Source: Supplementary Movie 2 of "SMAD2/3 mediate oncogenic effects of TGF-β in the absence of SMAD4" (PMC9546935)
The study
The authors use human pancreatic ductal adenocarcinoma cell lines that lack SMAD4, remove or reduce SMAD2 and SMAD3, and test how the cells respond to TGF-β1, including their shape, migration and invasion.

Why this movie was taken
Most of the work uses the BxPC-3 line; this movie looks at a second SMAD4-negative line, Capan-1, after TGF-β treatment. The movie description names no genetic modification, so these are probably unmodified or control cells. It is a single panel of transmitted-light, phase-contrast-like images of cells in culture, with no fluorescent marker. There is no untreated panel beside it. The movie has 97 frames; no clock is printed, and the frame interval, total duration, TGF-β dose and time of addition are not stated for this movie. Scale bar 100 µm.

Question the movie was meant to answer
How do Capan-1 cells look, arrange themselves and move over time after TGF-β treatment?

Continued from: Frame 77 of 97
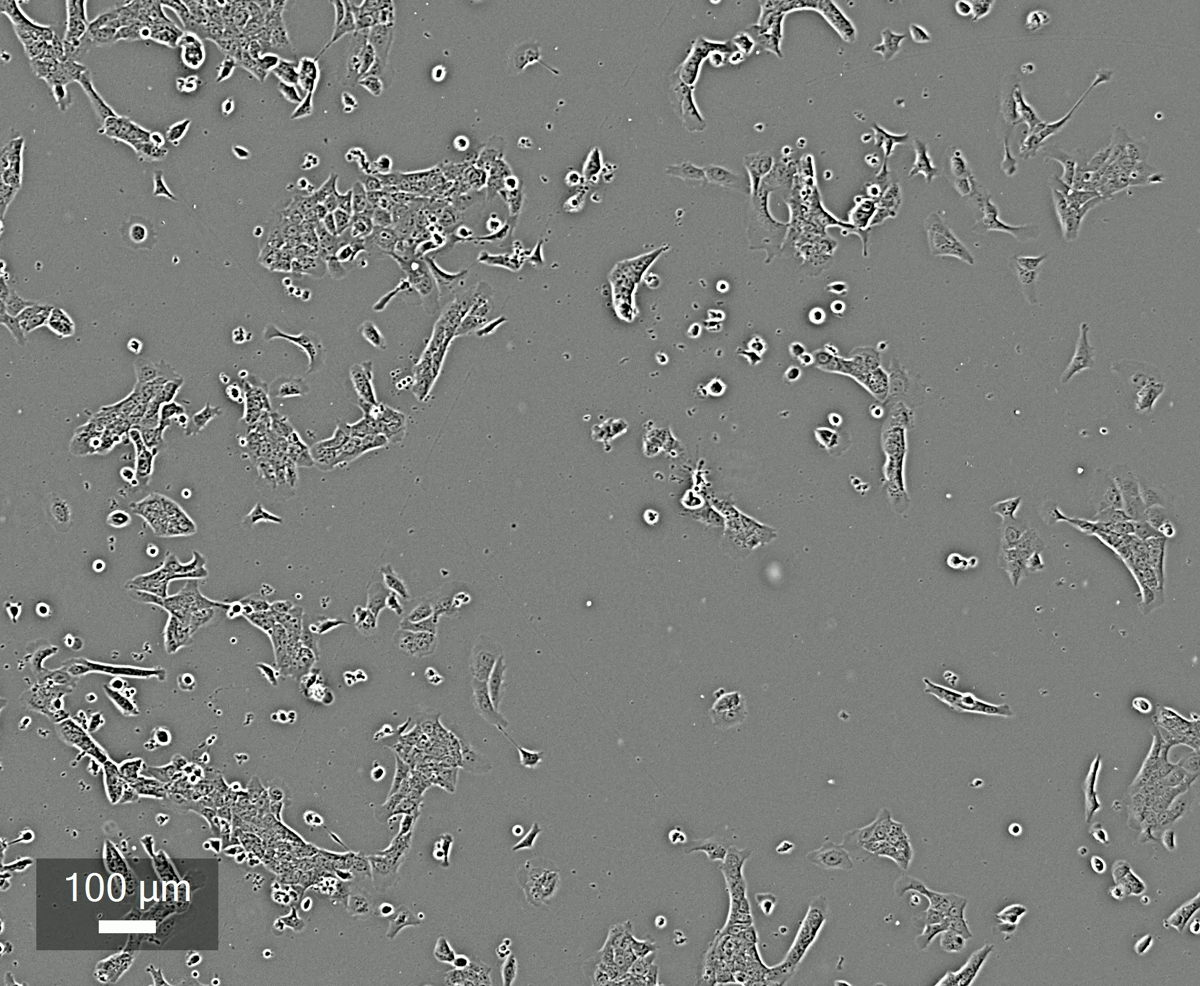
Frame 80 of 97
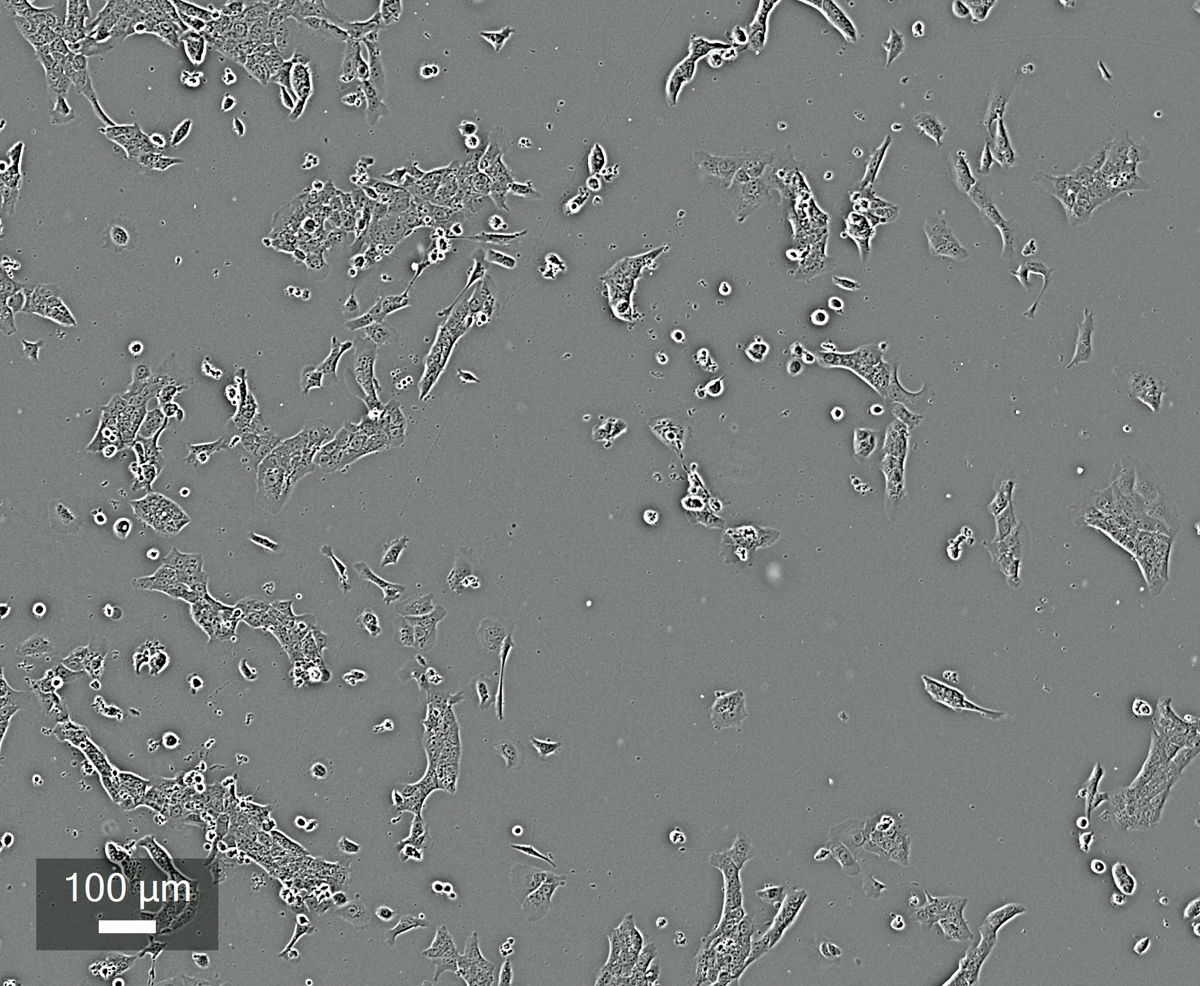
Capan-1 cells keep exchanging partners: thin, loaded links fail within a frame or two, while links probably under less strain widen. At lower left, the column on one side of the dense sheet stretches its link into a narrow neck, parts by the third frame and pulls up into a compact column with a shortening tail, although that link had held for many frames. The ring's limb, which had only just fused with the sheet's other end, stays joined. A link's age therefore does not predict its survival. The ring's strap thins to a thread, then breaks up, leaving rounded, clumped cells; some may be dying.

The bridge between the two groups above behaves oppositely to the neck, thickening into a continuous band, as do two groups beneath the hollowed-out island. Probably cadherin contacts there mature faster than traction pulls them apart.

At upper right, thin cells leave the dense column and join two flat neighbours as a spread patch, a direct partner exchange. Nearby, a long-legged group withdraws its leg within one frame. Adhesion remains functional but labile; TGF-β's role is still untested.

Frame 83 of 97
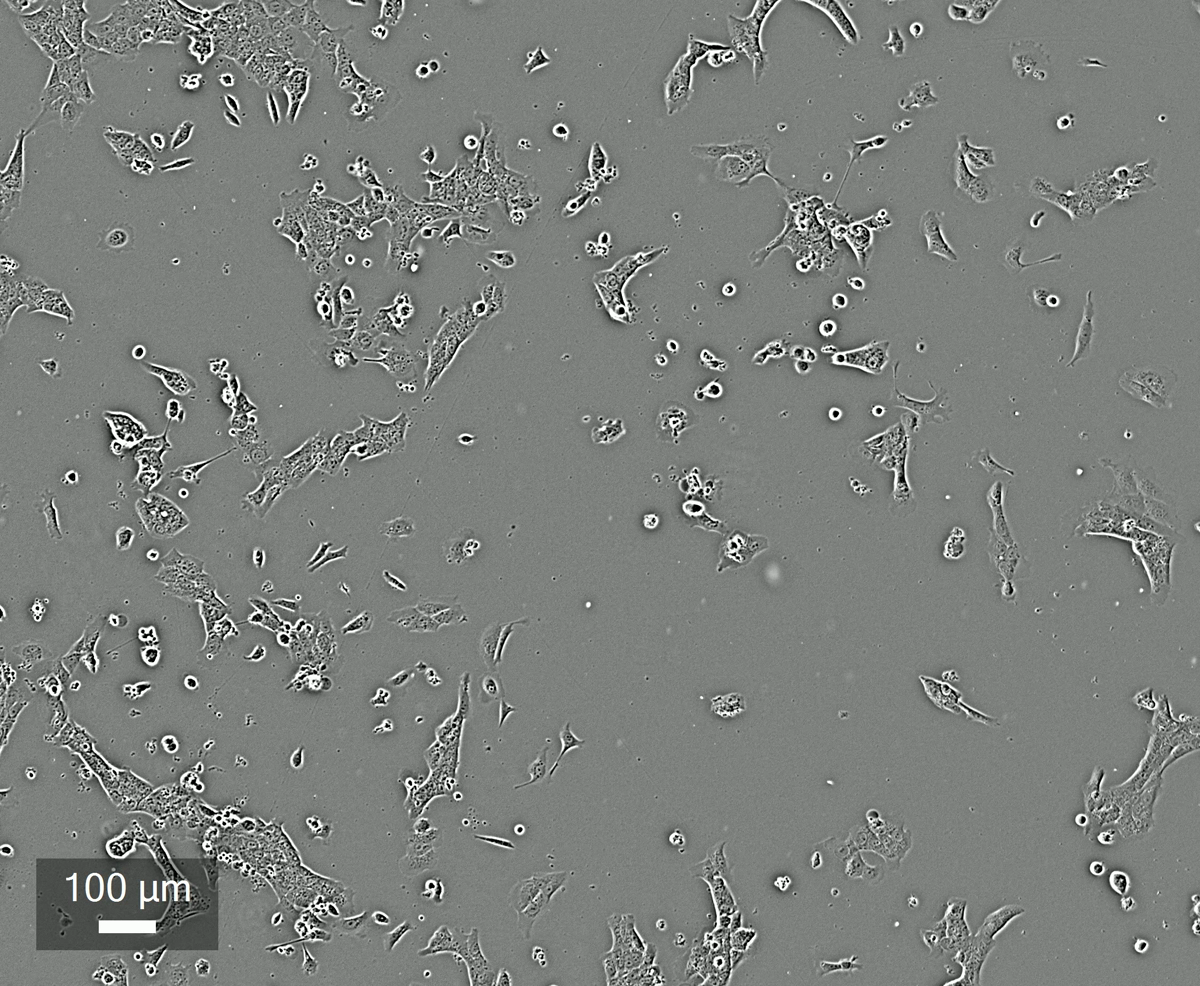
Capan-1 cells are losing links across the field, including one that had looked secure. The lower-left band I described as maturing narrows within a frame and parts by the next, leaving a fine thread and elongated cells at the torn end; a wider bridge was therefore not a durable one. The large top-left sheet also loses its thin leg to a small group by the last frame, and the lower column separates from its bottom cells, then tapers. Probably actomyosin tension outlasts the remaining contacts.

Breaking again leads to exchange. The stalk on the bowl shortens, lets go by the third frame and apparently joins the loose cells above. The island to its left tears apart, leaving a teardrop-shaped fragment and thick, retracted cells.

At upper right, the dense column and its neighbour instead meet by the third frame and compact into a star-shaped cluster. One of its cells stretches away on a long, thin process but is still tethered at the last frame, so it has not been released. Cells still re-adhere, so this is labile cohesion; TGF-β's role remains untested.

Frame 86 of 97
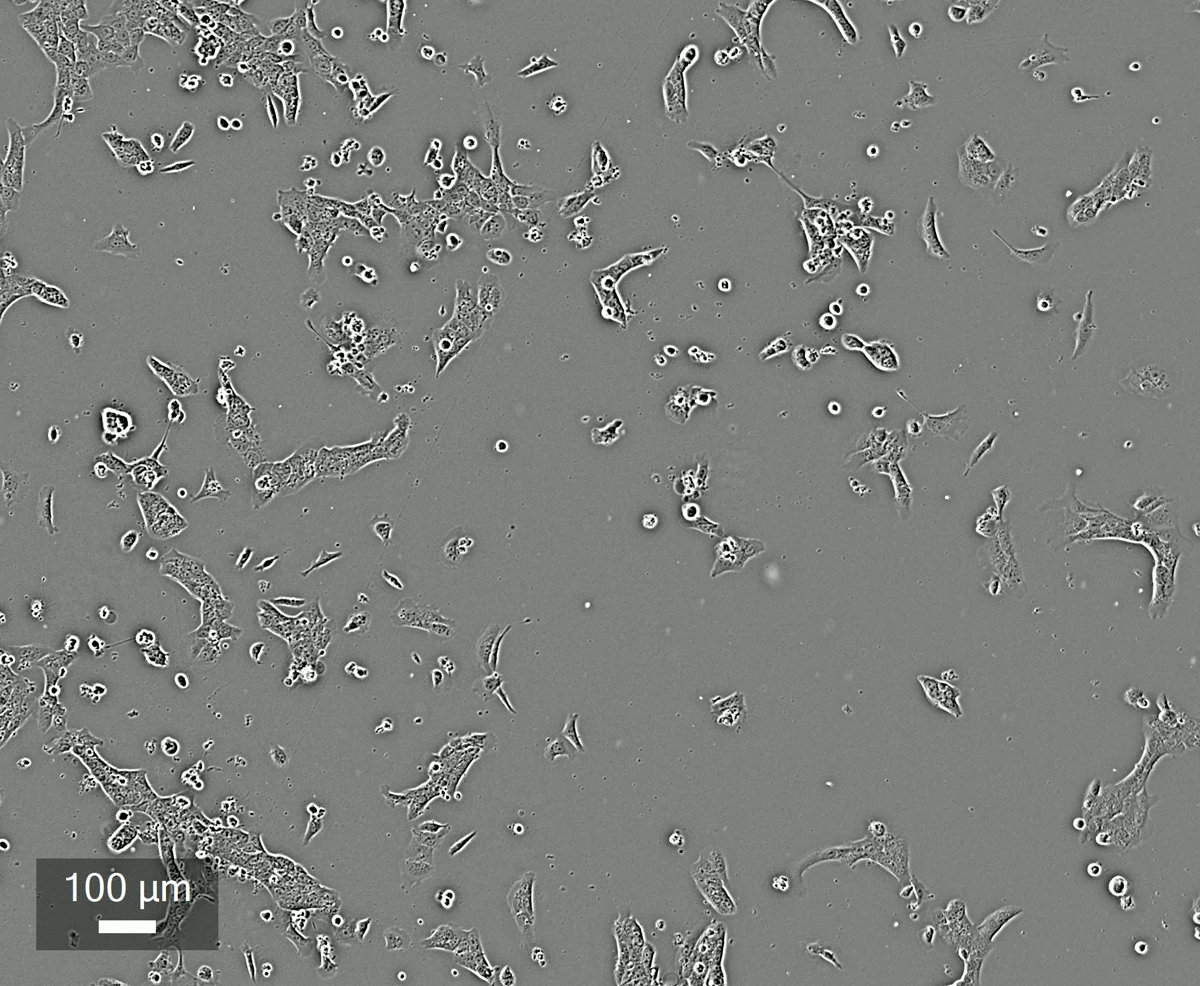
Capan-1 cells are now mostly pulling in their extensions, and many groups compact without fully dispersing. The upper-right crescent stretches a long leftward arm, then withdraws it within a frame to become a short column, as expected when actomyosin contraction outlasts weak front adhesions. The straggling cells below the hollowed-out island separate from their elongated neighbour within a frame, then gather into a thick clump, while the lower column shortens and swings round.

Tension also remodels intact groups: at left, the ragged band straightens as its end closes on the upright column to form a V. A nearby single cell loses its long tether and becomes multi-pointed. At the bottom, by contrast, a column parts within a frame into two cohesive pieces.

Protrusion continues at lower right, where a group sends out a long, arched arm. The tethered cell of the star-shaped cluster is still attached after two frames, and in the last frame a rounded body sits at the cluster's edge near its tether, so it was probably drawn back rather than freed. TGF-β's contribution remains untested.

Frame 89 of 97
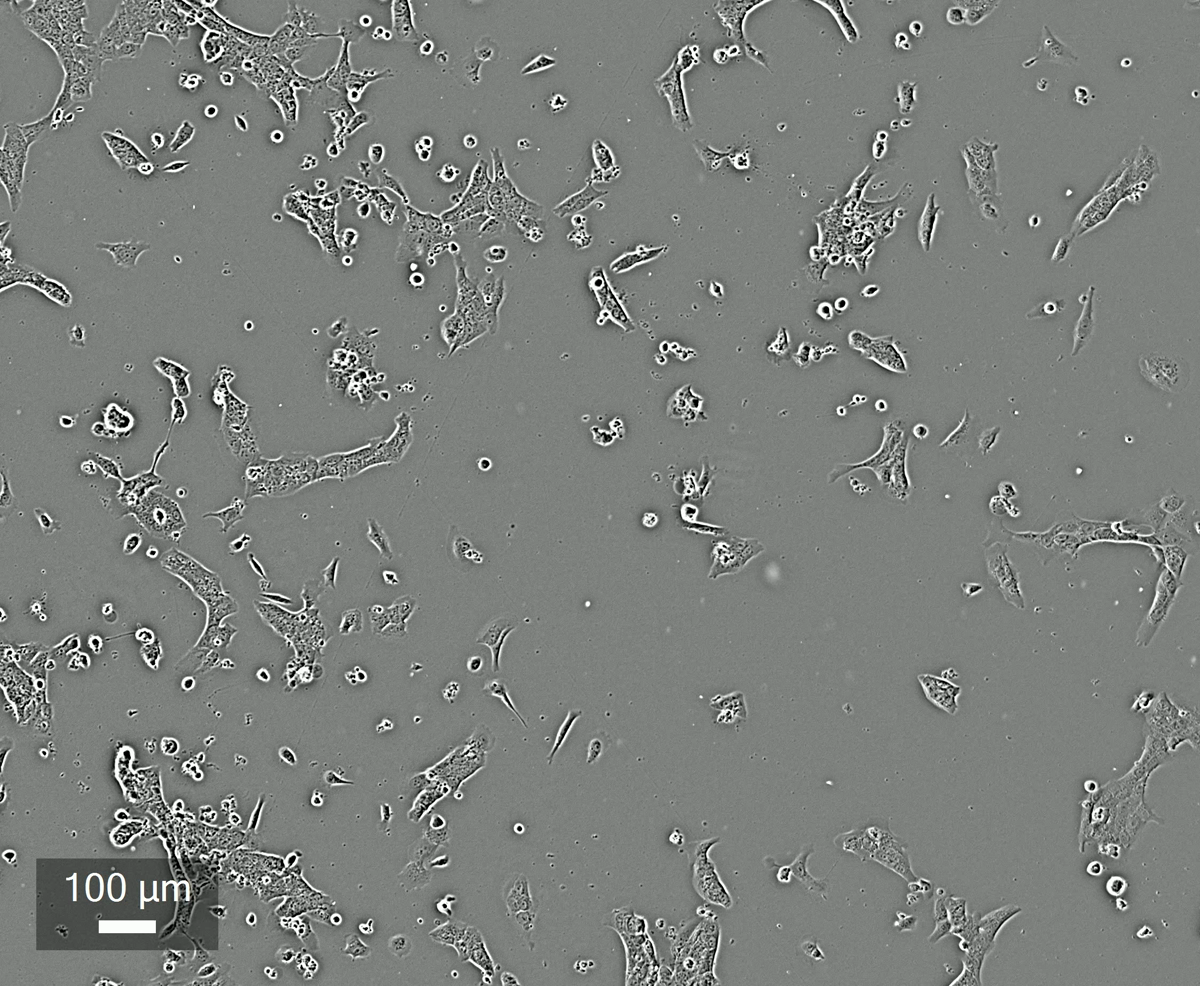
Capan-1 cells are again breaking narrow links, and one stretched arm now shows release from start to finish. At lower right, the arched arm thins within a frame while its tip grips the substrate, draws out to a thread by the next, then parts. A separate multi-pointed cell remains at its far end and the parent group shortens, probably because tip adhesions outlasted the cell–cell contact.

Larger groups divide the same way. The upper sheet left of centre narrows to a beaded bridge, and its left part pulls into a thick, compact piece, with the intervening cells loosely strung between. The angled group near the centre loses its upper limb as a lens-shaped body, and the star-shaped cluster loses its tether by the third frame.

Joining continues: at left, a branched group fuses with the oval island below it, and the V's corner holds. At right, another group extends an arm to loose cells. Fragmentation without full dispersal persists; TGF-β's role remains untested.

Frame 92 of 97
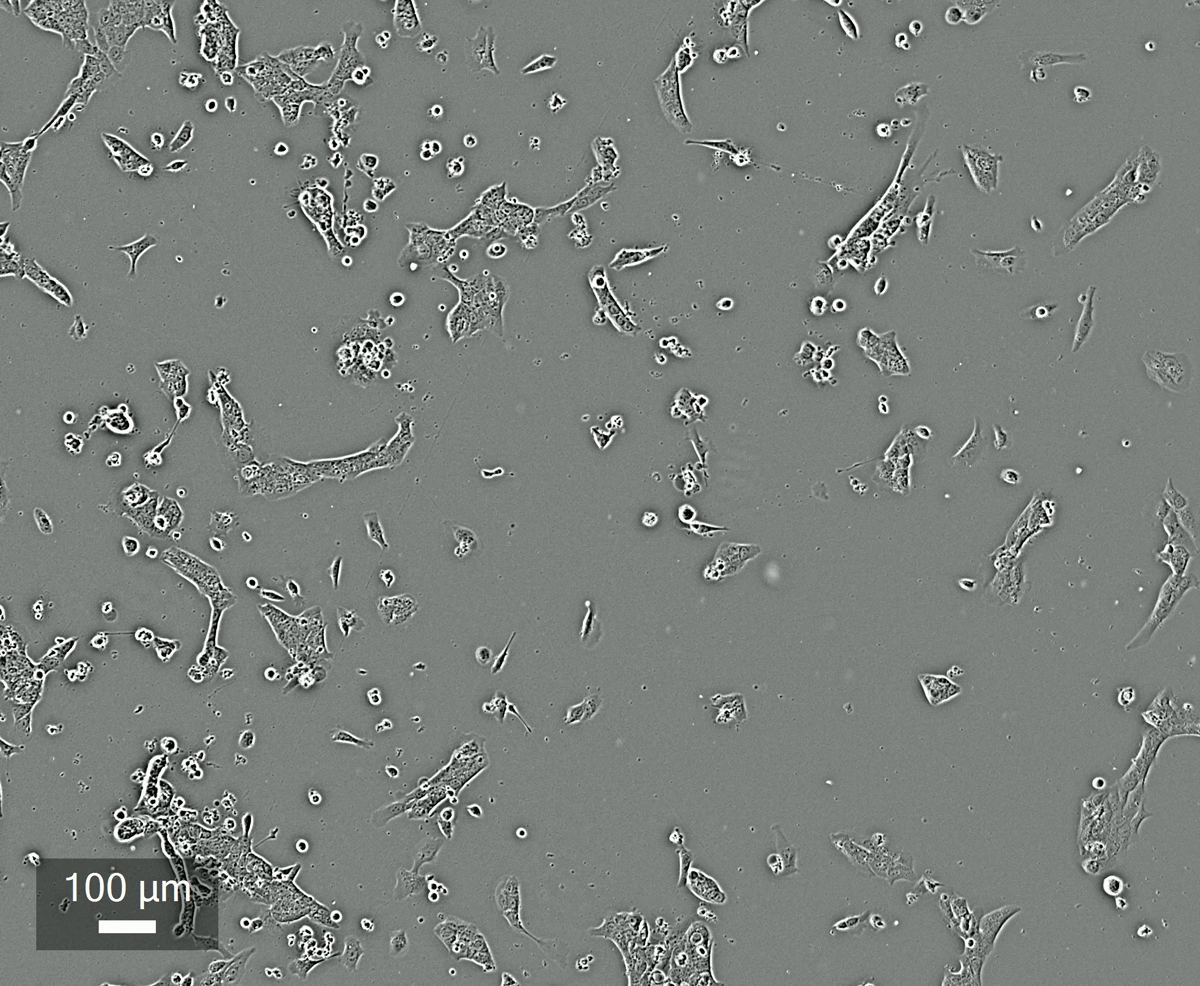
Capan-1 cells are still exchanging neighbours, and here a whole cluster also takes on one direction. The star-shaped cluster at upper right replaces its many points with a single long axis by the third frame, then lengthens into a narrow bundle with a long leading or trailing process. Its cells probably align because traction along one axis outcompetes the other protrusions, while the remaining contacts hold them together.

The arm I described at right breaks from its parent within a frame, shortens and joins the cells below it as an upright column by the last frame, a complete transfer between groups. The beaded bridge left of centre also parts, yet the sheet on its right gains a narrow link to a neighbour.

At left, the fused oval island compacts and loses its thin tether only in the last frame, as the curved column below thins into a neck with a bulky end. Elongation and cohesion coexist; TGF-β's role remains untested.

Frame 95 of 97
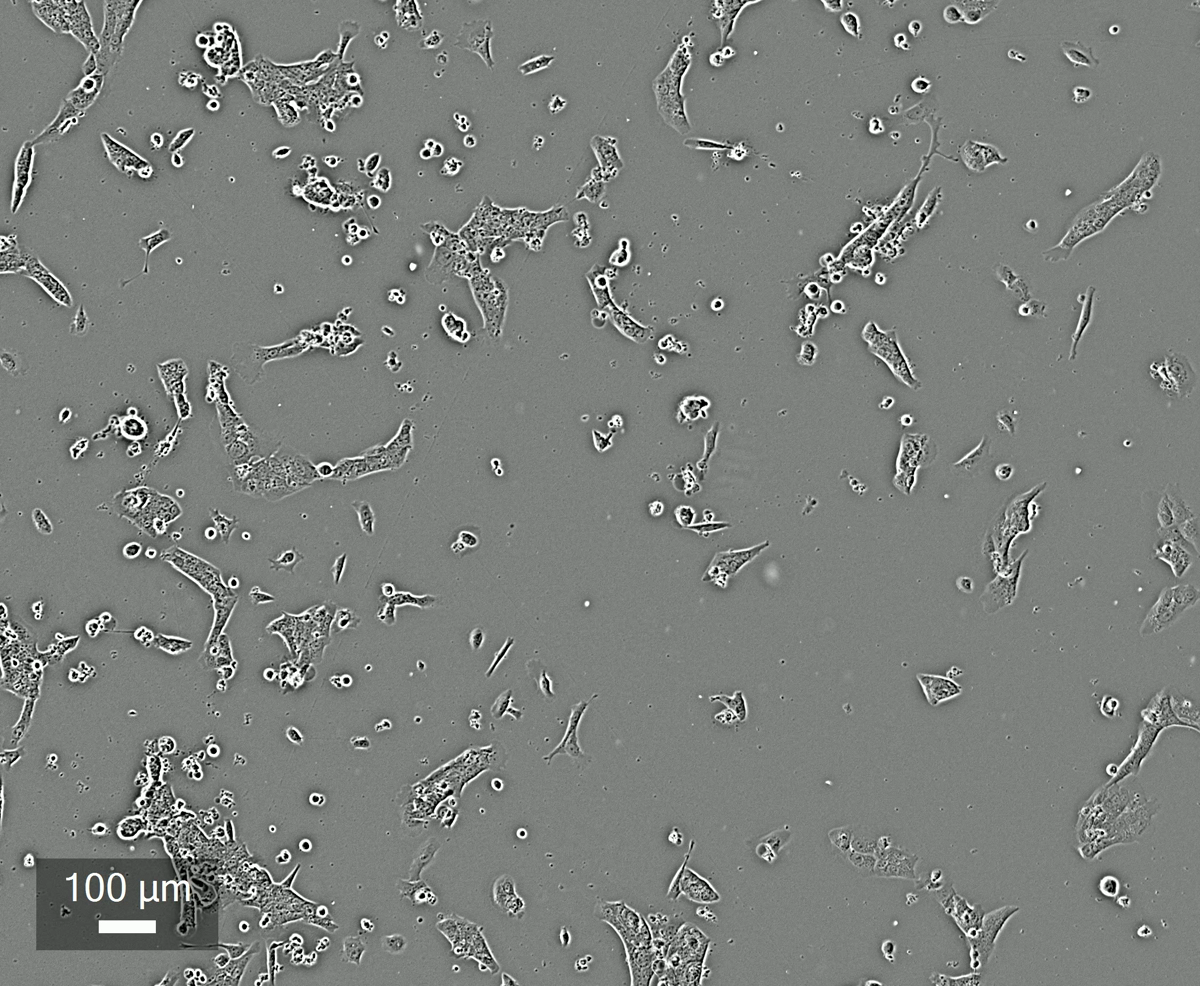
Capan-1 cells are still joining on one side of a group while tearing on the other, and a rounded clump here breaks symmetry. Above the V, that clump begins with a thin margin all round, extends a leftward front by the third frame, then draws into a tapered group with a thin leading margin and bulky rounded cells behind. Local Rac-driven actin assembly probably wins on one side while contractility dominates the rest, giving the group direction without dispersal.

The sheet left of centre fuses with the patch below it by the third frame, then loses its right-hand bridge by the last. One V limb pinches beside a rounded cell, perhaps mitotic or dying, but stays joined. At upper right, the bundle's long process forks and contacts a flat cell through a thread.

Single cells also vary: one at left exchanges several points for a tail, while a long-tailed cell near the bottom retracts and rounds. TGF-β's role remains untested.

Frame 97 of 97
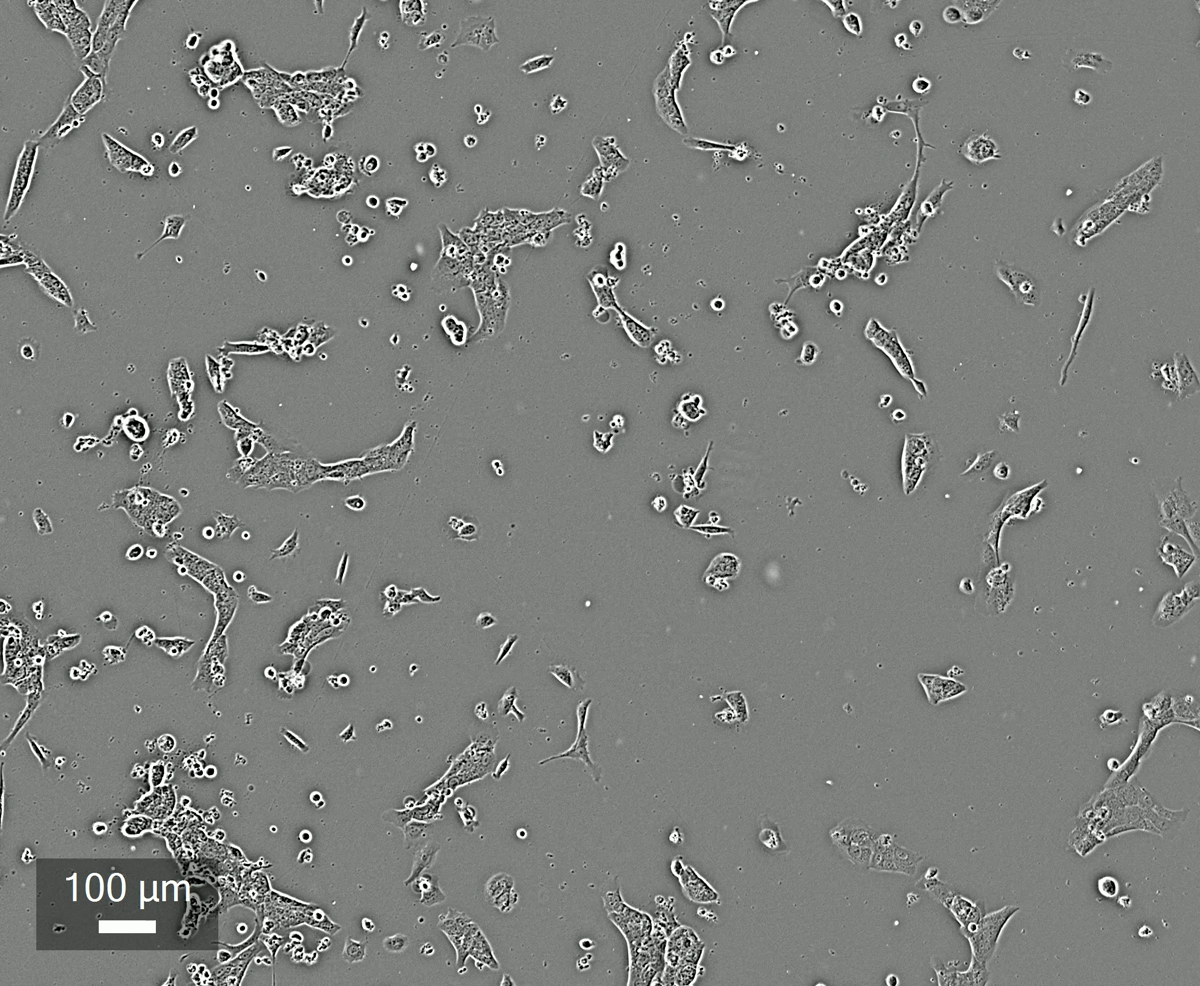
Capan-1 cells end the movie still trading partners, and a brief approach here ends with one island giving up a piece. The polarised clump's leading cell reaches the upper tip of the V within a frame. By the last frame the tip has come away from the V and lies as a small piece beside the clump's front, touching or nearly so, and a hole has opened in the limb below. The new contact probably added traction to a limb already yielding, though the limb may have torn by its own contraction. The V's pinch does the opposite: its rounded cell flattens into a continuous strap, which argues against my suggestion that it was dying.

The upper-right bundle loses its thread to the flat cell, which contracts, while its long process swings away. The pointed group right of centre rounds up, and the lobed sheet at lower left narrows into a curved band, yet the group below it stretches to meet loose cells.

Capan-1 thus finishes as mobile, labile, still-adhesive fragments mixed with single cells. This fits a partial mesenchymal state, but the movie alone cannot assign it to TGF-β.

